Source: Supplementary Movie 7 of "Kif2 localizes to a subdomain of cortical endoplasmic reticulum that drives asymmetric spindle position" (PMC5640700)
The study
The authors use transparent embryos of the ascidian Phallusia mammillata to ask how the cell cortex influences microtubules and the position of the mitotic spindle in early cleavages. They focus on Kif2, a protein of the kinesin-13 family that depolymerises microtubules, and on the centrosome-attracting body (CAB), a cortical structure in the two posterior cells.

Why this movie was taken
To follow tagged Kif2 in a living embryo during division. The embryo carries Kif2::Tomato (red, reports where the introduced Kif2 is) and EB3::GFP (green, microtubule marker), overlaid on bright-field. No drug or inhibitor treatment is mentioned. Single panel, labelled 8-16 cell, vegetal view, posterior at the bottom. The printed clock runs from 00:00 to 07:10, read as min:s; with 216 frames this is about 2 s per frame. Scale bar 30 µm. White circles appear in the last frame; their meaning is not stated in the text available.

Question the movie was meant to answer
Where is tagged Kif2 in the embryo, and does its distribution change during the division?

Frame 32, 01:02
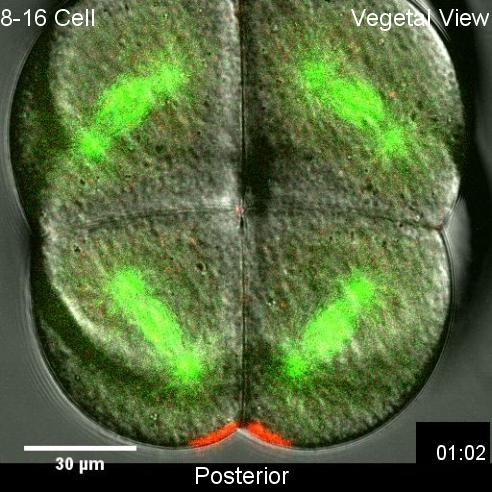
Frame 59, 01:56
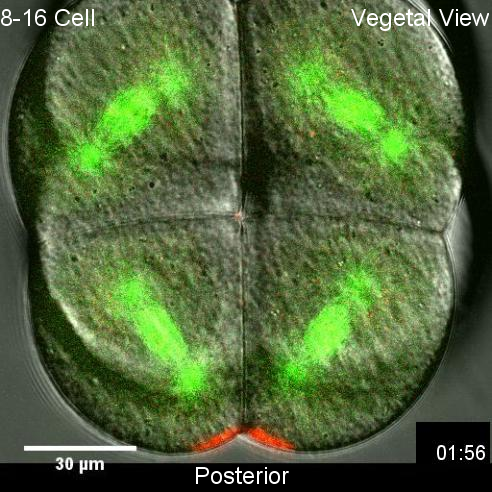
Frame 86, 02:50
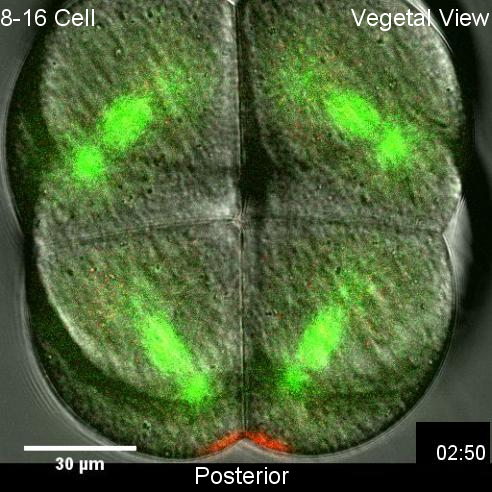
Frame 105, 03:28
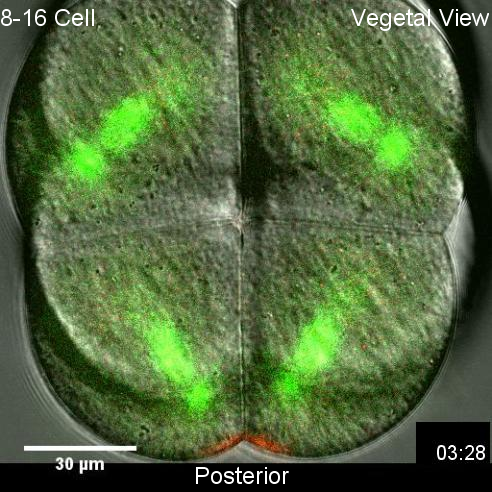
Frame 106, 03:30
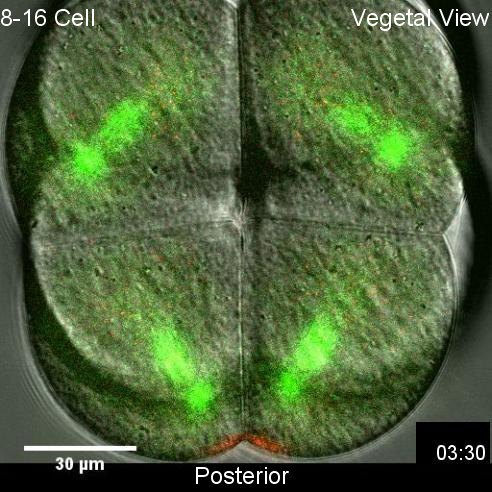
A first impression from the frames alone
Kif2 leaves the CAB during metaphase, well before the visible onset of anaphase. Tagged Kif2 at the CAB is about half gone by roughly 02:50, while the spindle Kif2 is still one undivided band. It is nearly gone by 04:24, and the cytoplasm dims far less. Anaphase-like splitting starts only around 03:10-03:30. The loss also speeds up, instead of following the even decay expected of bleaching. This points to a mitotic signal acting before anaphase, possibly a mitotic kinase or a change in the CAB endoplasmic reticulum (inference). Display saturation hides early loss, so the true onset may be earlier still. The 03:30 focus shift explains only one step.

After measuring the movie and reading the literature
Kif2 leaves the CAB before chromosomes separate
In dividing sea squirt embryos, much of the tagged Kif2 drains from a special patch of the posterior cell surface before the chromosomes pull apart, which the source paper already reports and plots.

What cannot be answered comes first: no movie here tests why Kif2 leaves. Metaphase arrest and kinase inhibition were not filmed, and Movie 7 has no stable CAB marker.

The centrosome-attracting body (CAB) is a cortical patch in the two posterior cells of the ascidian embryo that draws one spindle pole close and makes the division unequal. The first reader saw tagged Kif2 fade there before anaphase. In Movie 7 this holds for 2 of 2 CABs in one embryo: 0.36 and 0.49 of the starting signal at 02:50, 0.28 and 0.36 at 03:24, with cytoplasm at 0.77 and 0.75. The spindle Kif2 band is split between 03:24 and 03:38 in both A4.1 cells. In the B4.1 cells, which carry the CAB, two sets are resolved only later, so their anaphase is timed by their neighbours.

Three measurements weaken the reader's argument. In Movie 10, with no anaphase, CAB Kif2 lost over half of its excess over cytoplasm in about 100 s of fast imaging, so cytoplasm is a poor bleaching control. The acceleration is not robust: 13% of CAB pixels are clipped at the start, and mostly unclipped pixels give irregular rates that differ between sides. The step at frames 104-106 coincides with a bright-field jump. Movie 7 alone therefore cannot exclude bleaching.

Movie 8 carries the case. From envelope breakdown to 13:15, Kif2 at the CAB falls from 220 to 74 and Plk1 in the same mask from 191 to 141; chromosomes are clearly apart only at 14:08. Kif2 had been rising beforehand under the same imaging. So 2 of 2 movies that can be timed show the early fall. Movie 4 fades in mitosis but cannot be timed.

How much goes before anaphase varies. The paper's 16-cell ratio is still near 0.6 at anaphase, Fig. 4c shows a bright CAB at metaphase, and about 40% of Ciona embryos still score positive at early anaphase. "Begins after envelope breakdown" is safe; "mostly gone by anaphase" is not general.

The source paper, PMC5640700, already says this: a Results section is headed "Kif2 is lost from the CAB after NEB", with onset 42 +/- 17 s and n=9, plotted in Fig. 3a. A referee raised the timing puzzle and the Plk1 ratio imaging was added in reply, so the reader's main proposed check exists. Only the trigger remains: a mitotic kinase or ER change is inference, and I found no paper testing it at the CAB. The finding is real, and it is the paper's own result.

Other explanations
1) Bleaching of a slowly exchanging cortical pool. As main cause in Movie 7 taken alone: about 25%. In Movie 10, a 16-cell-stage pair filmed at 0.8 s per frame, CAB excess over cytoplasm fell from 68 to 29 in about 102 s, about 0.5/min, similar to Movie 7's rate; cytoplasm above background fell only from 31 to 20. Laser dose and zoom differ, and its exact cell-cycle phase is not stated in the passages read. So cytoplasm is not an adequate control, and the unclipped pixels do not show clear acceleration. As explanation of the general phenomenon: under 5%, because of Movie 8's rise then fall, Plk1 reference and fixed endogenous protein.
2) Focus or drift: explains the step at frames 104-106 and perhaps left-right differences; about 5% as the whole cause.
3) Local destruction instead of release: not excluded, as the paper itself says; some photoconverted Kif2 leaves intact, and the authors argue against APC/C because there is no destruction box.
4) Loss triggered by anaphase onset: under 5% for the start of loss; a later contribution is possible.

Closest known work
Nearest, opened: PMC5640700, the source paper. Same: Kif2 leaves the CAB from shortly after NEB, before anaphase, measured against a stable CAB marker. Differs: no kinase or other trigger tested in the passages read. Nothing about the timing is left as new. Also opened, keyword search only: PMC3447887 (ascidian Aurora), no match for Kif2 or CAB. Abstract only: PMC4466640 and PMC4102797, Plk1 control of the related MCAK in mammalian cells, different protein and site; PMC5830320 and PMC5927453, CAB in other tunicates.

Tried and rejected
Fixed-window CAB measurement: false rise because the CAB moved through the window edge; replaced by tracking. Fast final loss of -2.88/min at frames 133-145 not used: thresholded mask next to a caption bar. Acceleration as evidence against bleaching: withdrawn after the unclipped-pixel test. Cytoplasm as bleaching control: rejected after Movie 10. Movie 4 (Kif2 and microtubules both green): CAB mean 167 at frame 56, 154 at 62, 137 at 65, 110 at 68; fading overlaps spindle growth and elongation, so it does not establish loss before anaphase. Faint late return after frame 147: coincides with bar removal, not pursued. Searches for kinase control of Kif2 at the CAB: nothing direct.

